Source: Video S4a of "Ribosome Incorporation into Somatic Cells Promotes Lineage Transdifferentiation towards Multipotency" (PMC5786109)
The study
The authors add purified ribosomes to freshly trypsinised mammalian fibroblasts and test whether the cells take them up and what this does to cell behaviour, identity and the cell cycle.

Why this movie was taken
It belongs to the live cell-cycle analysis. The cells are mouse embryonic fibroblasts from 14.5 dpc embryos of the R26p-Fucci2 line, a fluorescent cell-cycle reporter. By the usual Fucci2 convention, red nuclei are in G1 and green nuclei in S/G2/M; the paper does not spell out the colours. The methods describe culture with Lactobacillus acidophilus ribosomes in human ES/iPS medium, imaged in an IncuCyte ZOOM (96-well plate, 10x objective). There is no detailed caption, so that this file (a of a pair, a and b) is the ribosome-treated culture is inferred. Single panel, transmitted light with red and green overlaid. The printed clock runs from day 0, 0:00 to day 2, 0:00 in 50 frames, so about 1 h apart. Field 0.80 x 0.64 mm; scale bar 200 µm.

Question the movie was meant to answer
How do the fibroblasts behave over two days in this culture, and which cell-cycle reporter colours do they show, when and where?

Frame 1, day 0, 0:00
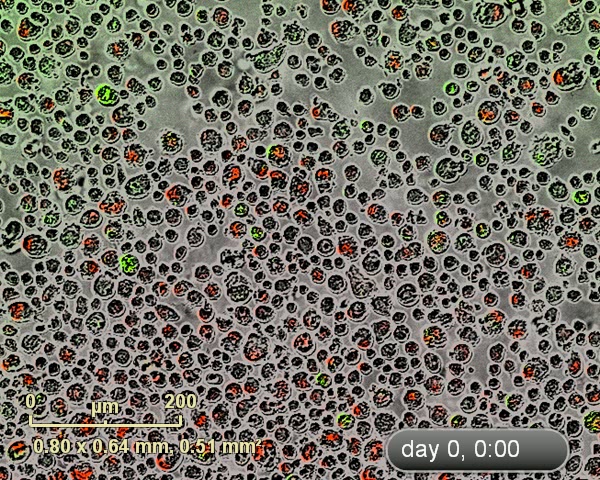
These are mouse embryonic fibroblasts carrying two cell-cycle reporters built on degradation. In Fucci2, a Cdt1 fragment accumulates in G1 nuclei and is destroyed as S phase begins, while a Geminin fragment accumulates through S, G2 and M and is destroyed by APC/C around mitotic exit. A cycling cell therefore passes from Cdt1 to Geminin signal, then loses both briefly after division. Fibroblasts normally attach through integrins, spread and divide. The experiment asks whether cells given bacterial ribosomes after trypsin treatment, which strips their adhesions, still do so; that this is the treated culture is inferred.

At the start the cells are almost all rounded and separate, as expected of freshly trypsinised cells that have not rebuilt adhesions or stress fibres. Only a few have irregular or elongated outlines. They are densely seeded and vary widely in size; the smallest, dark bodies may include shrunken or dying cells. Many cells carry the Cdt1 reporter, suggesting G1 or quiescence, and only a scattered minority are strongly Geminin-positive, so few are clearly in S/G2/M. Many show neither clearly, which could mean early G1, weak expression or lost viability. The diffuse Geminin-channel haze toward one corner is background, so only signal confined to cells counts.

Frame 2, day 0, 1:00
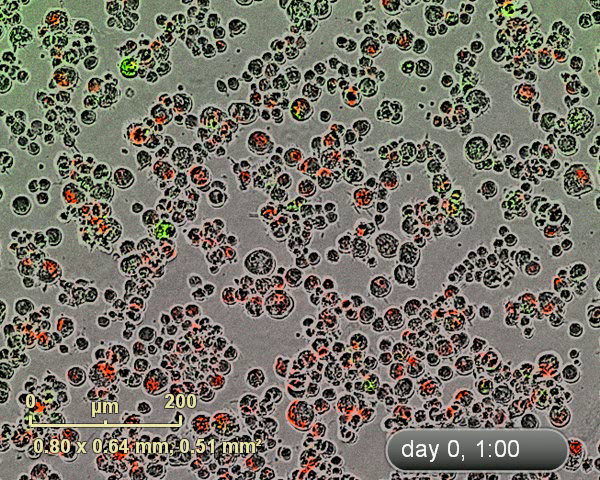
Within an hour the cells have gone from mostly separate to clustered: they now touch in chains and clumps with bare substrate between them, yet nearly all remain round. Contact between cells has therefore come before spreading. The brightest Geminin-positive cells can be recognised again in this same region, and they have shifted only about 10-15 µm relative to the field, so the clumps form from near neighbours over short distances. Since weakly attached cells can be carried together by settling and fluid movement, active crawling is not needed to explain this. What holds them is not shown; surviving or restored cadherins are one candidate, and added ribosomes, or sticky DNA from damaged cells, could also bridge surfaces. A few cells bear fine spikes, possibly filopodia or retraction fibres, but there are no broad lamellae that would show established matrix adhesion.

The reporter pattern is little changed: Cdt1-positive cells are mixed through the clumps and Geminin-positive cells remain few. The two or three Geminin-bright cells that can be followed keep their signal, so they are still in S/G2/M; an hour is too short to expect much more, and most other cells cannot be identified again.

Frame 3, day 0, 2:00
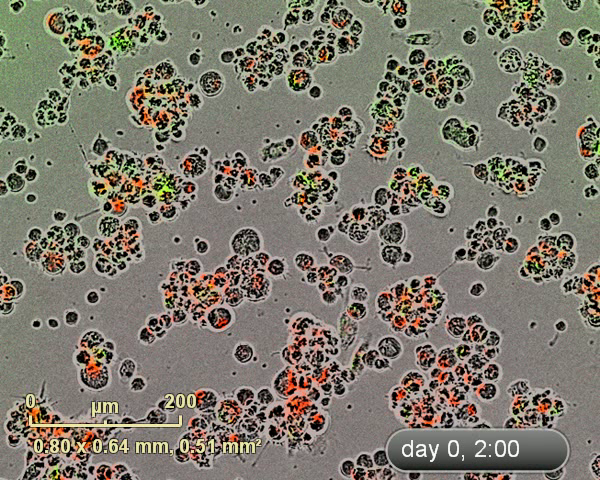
The cells are gathering the loose chains into compact, separate aggregates, with wider bare substrate between them and fewer single cells. Tighter packing within an hour suggests that contacts now hold and strengthen. Cadherin adhesion with actomyosin contraction could draw cells together this way, though continued drifting and sticking of loose clumps could contribute and neither is resolved here.

Some cells now clearly have working cytoskeletons: long thin processes reach out from several aggregates, one single cell bears processes at opposite ends, and a few cells between clumps look flatter and elongated, probably beginning to grip the substrate. These processes strengthen the case for active traction alongside passive gathering, but most cells stay round, so cell-cell cohesion still outpaces spreading.

Cdt1-positive cells are carried into the aggregates with a few Geminin-positive ones. Brighter Cdt1 patches there may simply be stacked cells, so they do not show a shift toward G1.

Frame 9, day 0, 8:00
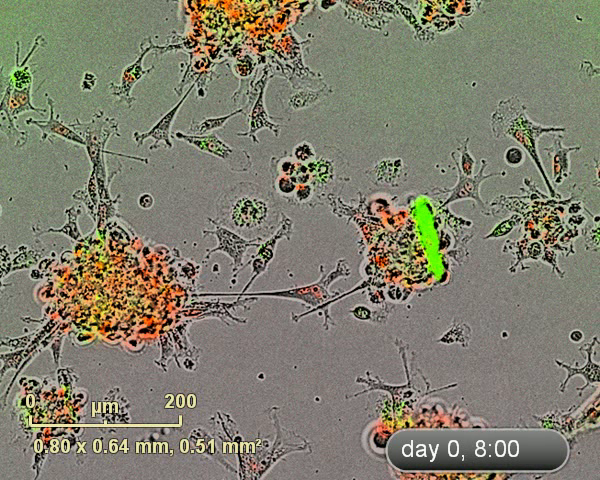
The fibroblasts now split into two adhesive states: some remain packed in large, compact aggregates, while others grip the substrate and spread around them. Star-shaped and spindle cells fringe the clumps with lamellae and processes, as expected once integrin adhesions and actin protrusion recover from trypsin. From 5:00, a two-lobed aggregate about 260 µm long rounds into one mass about 200 µm across, probably through cell-cell adhesion and cortical tension. A cell at its edge moves outward, trailing a process that lengthens to over 100 µm and bridges toward a neighbouring aggregate, which is active traction rather than drift.

The first two hours of gathering took place in one region, but the view jumps after 2:00, so only regions with matching landmarks give true histories from here on.

Several spread cells show Cdt1-positive nuclei, so spreading does not require leaving G1. Granular Geminin-channel signal in flat cells may include autofluorescence, and the brilliant, uniform rod is probably a fluorescent fibre rather than Geminin. No division is visible.

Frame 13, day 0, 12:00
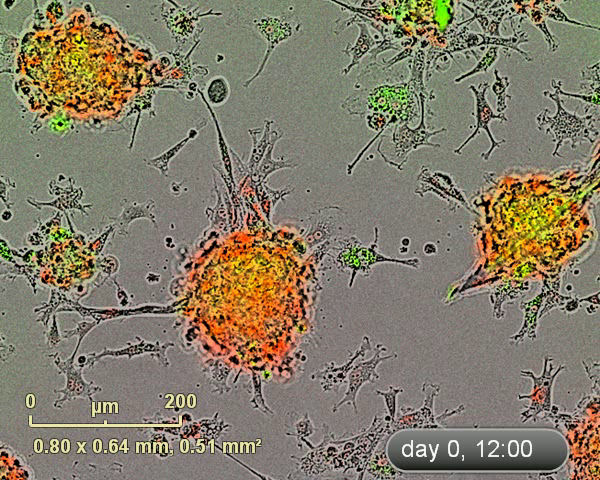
The fibroblasts keep both adhesive states through 12 h, and the compact aggregates are rounding up. The fluorescent fibre and the layout of its neighbours show that the region of 8:00-9:00 is back, so single aggregates can be followed. The rounded two-lobed mass is still one aggregate, and the large aggregate beside it, about 225 by 185 µm at 9:00, is now about 195 by 180 µm. It has lost length rather than grown, as expected if cell-cell adhesion and cortical tension pack the cells and shrink the free surface. Similar dense aggregates at 10:00-11:00 in a neighbouring region show that this is widespread.

At the upper edge of the large aggregate, elongated cells with some Cdt1 signal fan onto the substrate, still joined to the mass, as they were at 9:00. Integrin traction is probably pulling them outward while cohesion holds the rest together; whether they are leaving or being drawn in is unresolved.

Cdt1 signal dominates the aggregates. The overlap with Geminin signal in their cores is better explained by stacked cells and autofluorescence than by synchronous S-phase entry. Some flat cells have coarse, granular Geminin-channel signal without a clear nuclear outline, so they are not convincingly in S/G2/M. No division is visible.

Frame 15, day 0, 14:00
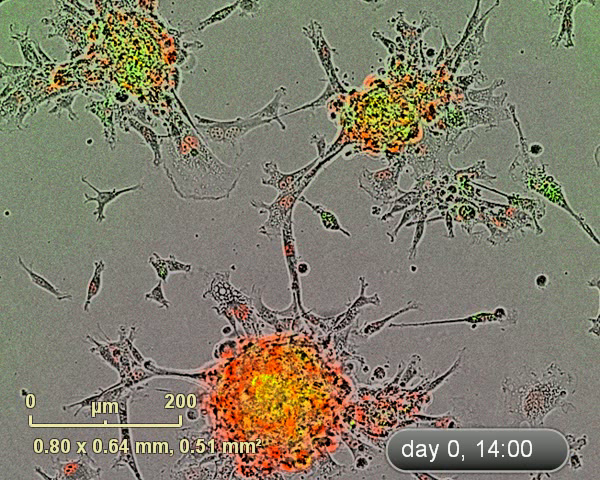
Fibroblasts at the edges of aggregates are now reaching across bare substrate and linking one aggregate to another. The region differs from the one at 12:00, but landmarks allow a 13:00–14:00 comparison. At 13:00, cells with broad leading lamellae extend from two facing aggregates, leaving a gap of about 40–50 µm; by 14:00 a continuous, narrow cellular cord spans it. Protrusion and integrin traction probably brought the cells into contact, and contraction could then straighten the cord. The aggregates have not visibly drawn closer, so any tension is still balanced by substrate adhesion.

Nearby, an open ring of cells closes into a compact cluster, and a flat cell narrows into a spindle with long processes, showing that spread cells keep remodelling their shape.

The cord and a large fan-shaped lamella contain Cdt1-positive nuclei, so these motile cells are probably in G1 or quiescent. Geminin-channel signal in the spindle remains granular, and I see no convincing division.

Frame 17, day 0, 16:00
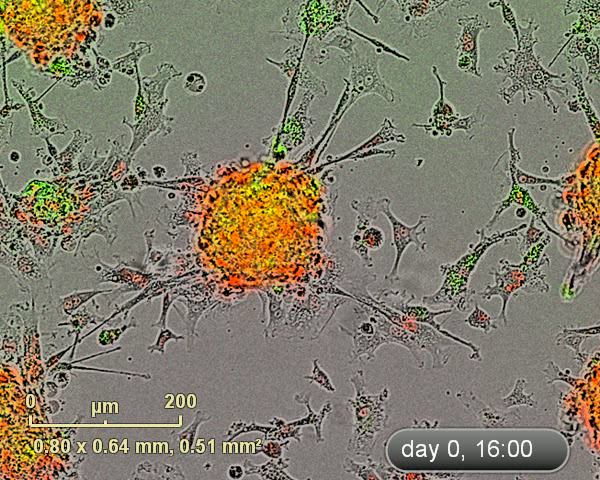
Aggregate-edge cells keep probing and pulling on their surroundings, and new tethers form within an hour. The view changes at 15:00, so the 14:00 cord cannot be followed, but landmarks match from 15:00 to 16:00. In that hour a straight, thin cord comes to link an aggregate with a separate cell rich in granular Geminin-channel signal, where a gap had remained. Neighbouring cells stay attached by long stalks with broad lamellae at their outer ends, a shape that suggests protrusion and integrin traction while cell-cell adhesion holds the rear. A Cdt1-positive spindle nearby disappears from its place, perhaps drawn back into the aggregate, so traffic may run both ways.

The near edge of another aggregate lies roughly 50 µm farther away, with stretched cells left between; contraction or displacement could explain this, as its far side is out of view.

Cdt1 signal still dominates the aggregates. Granular Geminin-channel signal in several spread cells remains poorly nuclear, so S/G2/M entry is unproven, and I see no clear division.

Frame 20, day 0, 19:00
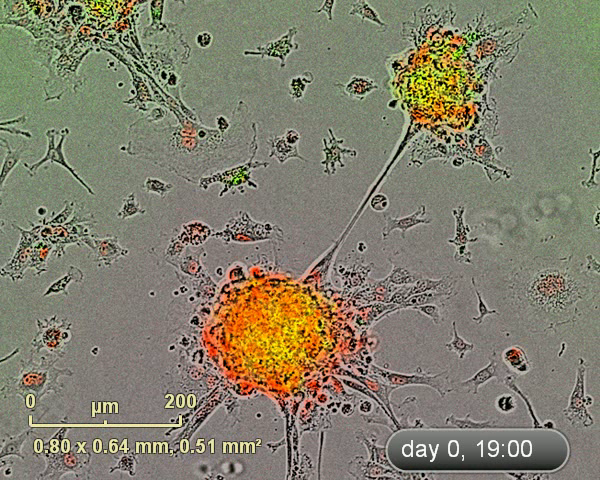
Neighbouring aggregates are now joined by long cords that last, while shorter edge contacts come and go. The view jumps after 17:00, but the layout at 18:00 and 19:00 matches that of 14:00, so the cord here is probably the one that formed between 13:00 and 14:00, still in place five hours later. From 18:00 its splayed base narrows into a taut strand; it bridges about 240 µm between the same two aggregates. Actomyosin tension and retraction of side attachments probably explain the narrowing. Yet their centres remain about 400 µm apart, as at 14:00, so substrate adhesion still balances the pull and traction has not drawn this pair together. Meanwhile an edge cell that had been pressed outward disappears into the outline or withdraws, and a small Cdt1-positive cell beside it largely loses contact while staying put, presumably held by its own adhesions.

A very broad, flat cell holds two adjacent Cdt1-positive nuclei at both times. It may be binucleate, or two overlapping cells; division was not seen. Cdt1 signal still dominates the isolated cells with clear nuclei, and mixed signal in the stacked aggregates cannot be assigned to phases.

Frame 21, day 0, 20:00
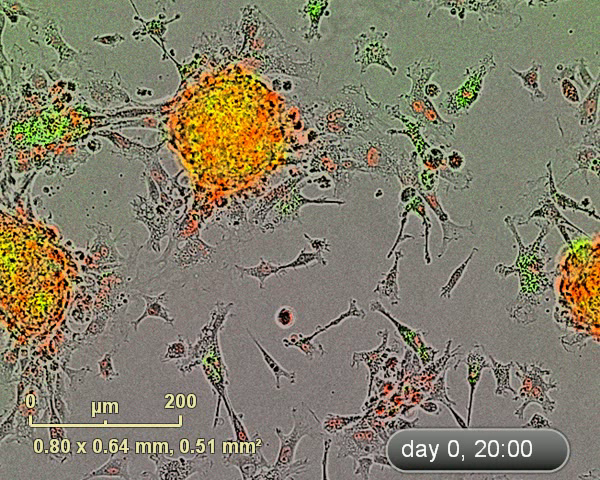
Tension across bridging cells is now drawing neighbouring aggregates together. The view has returned to the region of 16:00-17:00, so the long cord of 19:00 cannot be followed, but these aggregates can. The compact one, now about 160-175 µm across, joins a looser, flatter cluster through several roughly parallel strands spanning about 105 µm, against about 140 µm at 16:00-17:00. On its lower side, the gap to another large aggregate has narrowed by roughly 80-100 µm since 17:00, with both edges moving inward. Contraction of the spread and stretched cells between them is the likeliest pull, though it is not reported directly. At least one strand appears to contain a Cdt1-positive nucleus, so these bridges probably include whole stretched cells as well as thin processes. Elsewhere, spread cells form an open, Cdt1-rich cluster, also present at 17:00, that has not rounded up, suggesting that substrate traction there balances cohesion.

Spread cells beside the compact aggregate have clear Cdt1-positive nuclei. One elongated cell has coarse Geminin-channel granules around a faintly Cdt1-positive centre, which favours cytoplasmic autofluorescence over nuclear Geminin. An isolated round, refractile cell shows Cdt1-channel signal without evident Geminin; a mitotic cell before anaphase should retain Geminin, so this one is more likely poorly attached or dying. I see no clear division.

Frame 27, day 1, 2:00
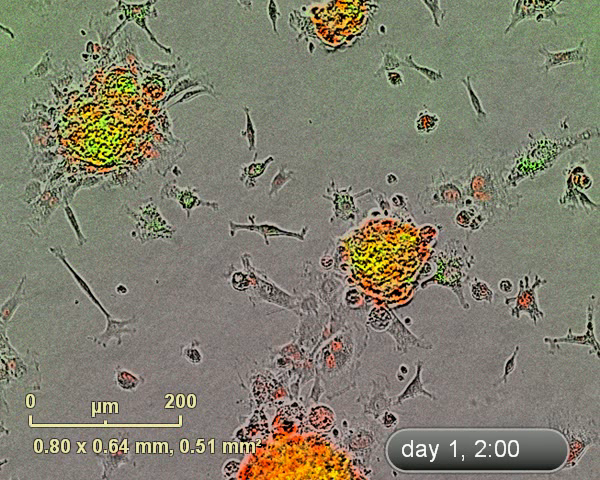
Adhesion and contraction are now fusing some neighbouring aggregates, while one elsewhere flattens instead. In one recognisable group, a small satellite sat beside a larger aggregate at 21:00, their centres about 110 µm apart. By 1:00 it is a lobe on the larger mass, at about 75 µm, and it stays so at 2:00. Cadherin contacts and cortical tension probably pull the surfaces together, while incomplete rounding shows that cells rearrange slowly.

The cord that joined the central aggregate to its larger neighbour at 19:00 is gone by 22:00, yet by 2:00 a mat of flat Cdt1-positive cells spans the space and the gap is down to about 170 µm. The cord from the satellite's host to spread cells at 21:00-22:00 is gone too, so single links detach within hours while broader cellular bridges replace them.

The aggregate around the fluorescent fibre, compact at 8:00 and fringed by spread cells at 15:00, lies at 23:00 as a flat mat of Cdt1-positive cells, so substrate traction can also win.

Round, vesicle-filled cells now border other aggregates, perhaps stressed or dying. Clear nuclear signal in flat cells is still Cdt1; Geminin-channel signal remains granular. I see no convincing division.

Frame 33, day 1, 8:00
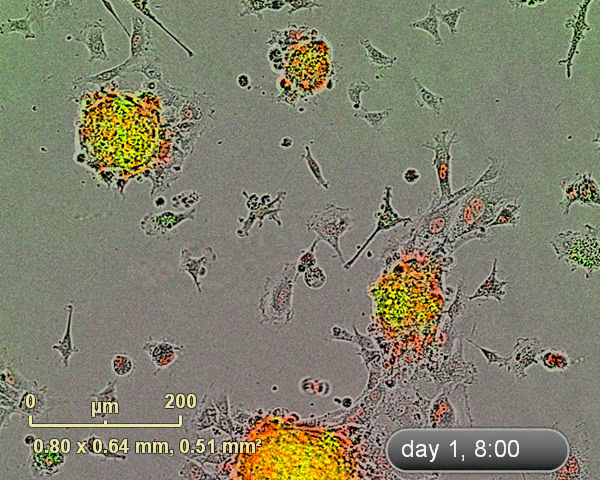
Aggregates are meeting, fusing and drawing on their neighbours through mats of spread cells. The view jumps away twice. In the first other region, at 3:00, the two large aggregates that were approaching at 20:00 are in contact along a broad waist. In the second, at 6:00, two loose Cdt1-rich clusters that lay about 260 µm apart at 0:00 are joined in one elongated mat, their centres about 155 µm apart. So approach and contact are general here.

In the recurring group, the fused satellite is still a lobe at 7:00, yet by 8:00 its host is nearly round, and most of the host's skirt of spread cells has gone, as expected if cortical tension and cell rearrangement minimise surface. The central aggregate elongates toward the larger one below it, and the gap between them shrinks from about 170 to 100 µm, mostly after 5:00. Spread cells, some Cdt1-positive, span the gap, so their contraction probably pulls the aggregates together, though cells loosening from the near edge also narrow it. On the opposite side, flat Cdt1-positive cells that lay apart at 2:00 are joined to the aggregate in a fan, perhaps providing counter-traction.

Clear nuclear signal in spread cells remains Cdt1, suggesting G1 or quiescence. A round, refractile Cdt1-positive doublet is not convincing as a division: cells just out of mitosis should lack Cdt1 signal, and it may be two loose or dying cells.

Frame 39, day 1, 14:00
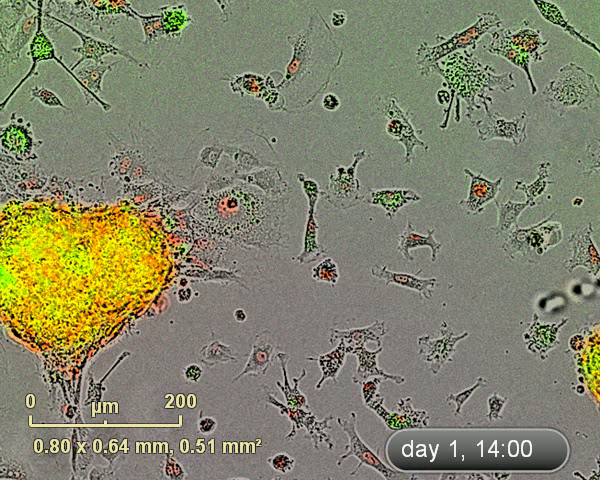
Aggregates that had only touched are now pulled together and fusing. In the recurring group the gap of about 100 µm seen at 8:00 has closed by 13:00, with the centres of the central aggregate and its larger neighbour only about 150-160 µm apart. The central aggregate has also moved roughly 40-50 µm away from the flat cells fanned out behind it, so the fan resists rather than keeps pace. This supports traction by the bridging cells, with cadherin contacts probably now taking over, and makes loosening from the near edge insufficient as an explanation. Both masses keep separate outlines, so fusion has only begun.

Another pair is further on. The view at 14:00 shows the region where two large aggregates were in contact at 3:00; in their place is a single heart-shaped mass with only a shallow cleft. Their merger therefore took at most about eleven hours from contact, probably by expanding cell-cell contact and cortical tension.

The fan's paired Cdt1-positive nuclei are recognisable from 8:00 to 13:00, so these cells show no S-phase entry over five hours. Geminin-channel signal in spread cells remains granular, and I see no convincing division.

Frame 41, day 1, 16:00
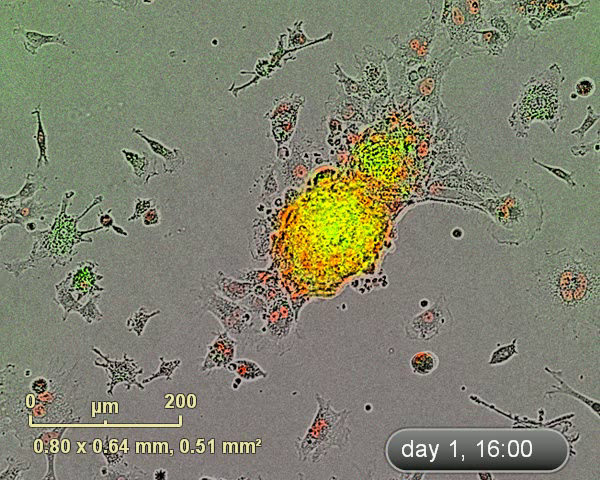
The central aggregate and its larger neighbour are probably now fusing. Matching nuclei and stray cells show one region at 15:00 and 16:00, and the arrangement fits that pair. Their centres are now about 115–120 µm apart, against about 150 µm at 13:00, and they share a broad junction. Expanding cadherin contact and cortical tension could drive this, while the remaining waist shows that cells have not fully rearranged.

Substrate-gripping cells still anchor the smaller mass: the fan with its paired Cdt1-positive nuclei largely holds its layout from 15:00 to 16:00. A smooth concave strand runs from the junction to a broad flat cell, suggesting contractile tension balanced by adhesion. Small round bodies collect along the larger mass's free edge, perhaps shed or dying cells.

Several flat cells seem to contain paired or lobed Cdt1-positive nuclei. Binucleation without a witnessed division is possible, as is overlap. I still see no convincing nuclear Geminin or mitosis in spread cells.

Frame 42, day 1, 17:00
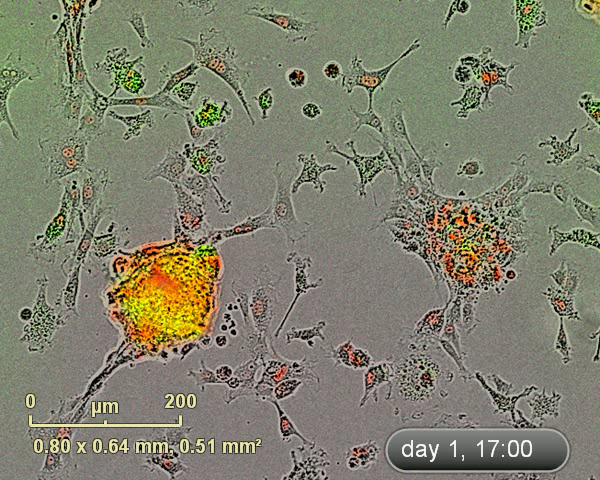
Cohesion has now won over traction in two neighbouring groups of cells. The view has moved, so the 16:00 fusion cannot be followed further, but this region was last seen at 10:00. One aggregate is still a smooth compact mass about 150 µm across, tethered by a long cord and, on the opposite side, by stretched cells reaching a flat, anchored one. Beside it, the loose mat of spread cells, about 200 µm long at 10:00, has drawn in to a cluster about 115 µm across. Its cells still fan outward on several sides, and smooth concave edges run between the anchored ones, as expected if contraction pulls the mat in against remaining substrate adhesions.

In that cluster, Cdt1 signal is prominent and Geminin-channel signal sparse, unlike in the compact mass. This supports stacking and autofluorescence as sources of the mixed signal, though real S/G2/M cells inside remain possible.

In some spread cells, paired Cdt1-positive spots seem to share one nuclear outline, so nucleoli are another possible explanation for some "paired nuclei". At 10:00, however, one flat cell here clearly held two separately outlined Cdt1-positive nuclei. Spread cells show no convincing nuclear Geminin or mitosis.

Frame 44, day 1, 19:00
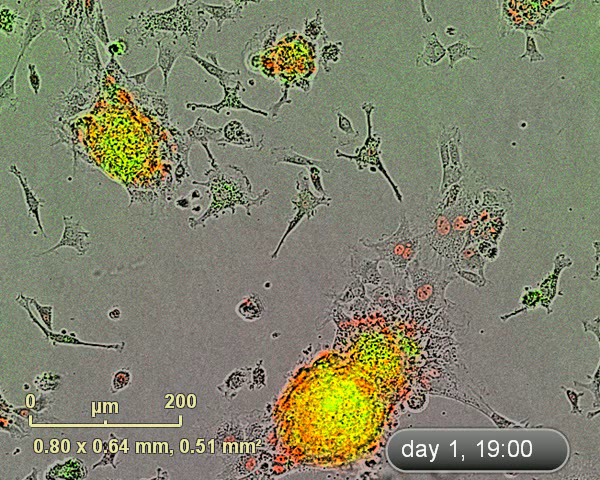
The fibroblasts' contractile tension is now both fusing aggregates and breaking weaker links. The view moved after 17:00, but the probable 16:00 pair is back: its centres are about 85–90 µm apart, against 115–120 µm, with a waist remaining. The Cdt1-positive fan largely holds its layout from 18:00 to 19:00, so continued merging probably relies on cell-cell adhesion and cortical tension.

A slender strand linking this fan to two distant spread cells gives way within that hour. Those cells stay put while the fan-side cells shorten by roughly 90 µm into thicker spindles, as expected if adhesion failed and contraction pulled them back. Another aggregate tapers toward the stretched cells above it, suggesting a tether that holds. Nearby, a cell exchanges a broad lamella for a star shape.

A round cell with Geminin-channel signal appears to be replaced by an elongated, perhaps paired shape. Re-spreading or contact fits better than division, since the signal persists. Bright spots within single Cdt1-positive nuclei favour nucleoli for some "paired nuclei".

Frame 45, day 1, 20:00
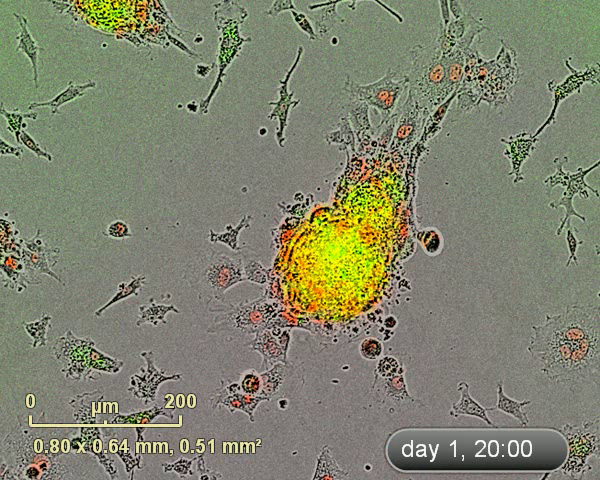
The anchorage beside the fusing pair gives way this hour, and the cells there pull in. The view has shifted, but the Cdt1-positive fan and fixed stray bodies match. The broad flat cells flanking the smaller lobe at 19:00, and the strand running far out from them, are gone. In their place the flank is smooth, edged by a taut cord running up into the fan. Adhesion failure followed by actomyosin retraction explains this best. Fan nuclei nearest the lobe lie about 15–30 µm farther from the lost side, as if rebalancing tension. A refractile round cell at that flank may be one that detached. The pair's centres remain about 85 µm apart, so fusion was slow this hour.

The elongated shape with Geminin-channel signal has stretched into two bodies joined by a long thin stalk. It could be a dividing pair, but granular signal persists in both bodies, no mitotic figure was seen, and one small Cdt1-channel spot has simply stayed in one of them, so a single cell pulled into two lobes is equally possible. The very broad flat cell away from the pair, also in view at 13:00 and 16:00, holds about four Cdt1-positive nuclei or nuclear lobes arranged in a ring, so it is probably multinucleate, with no division seen over those seven hours.

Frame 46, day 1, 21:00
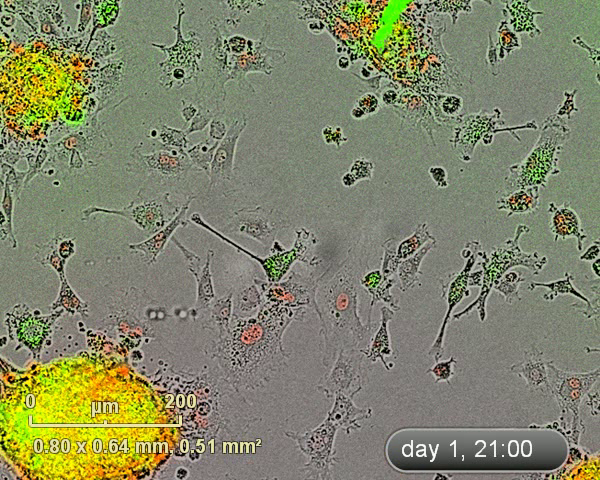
Fusion has built one of the largest aggregates so far. The view has moved, so the fate of the pair beside the lost anchorage cannot be followed, but the fluorescent fibre marks this as the region of 14:00. The heart-shaped mass seen then is now a smooth oval at least about 235 µm across that extends out of view; its cleft has vanished along the visible border within seven hours, completing the merger of two aggregates that were in contact at 3:00. Cortical tension and cell rearrangement probably smoothed the outline. Small round bodies crowd its edge, perhaps dying cells or fragments. The aggregate around the fibre stays looser and fringed by spread cells, where traction probably opposes rounding.

Two broad flat cells each hold a single oval Cdt1-positive nucleus with brighter internal spots, strengthening the nucleolus explanation for some "paired nuclei". Beside the large aggregate, a cell carries Geminin-channel granules in a ring around a paler centre, favouring perinuclear autofluorescence. A compact bright signal in one small cell could be nuclear Geminin, but no outline confirms it. I see no convincing division.

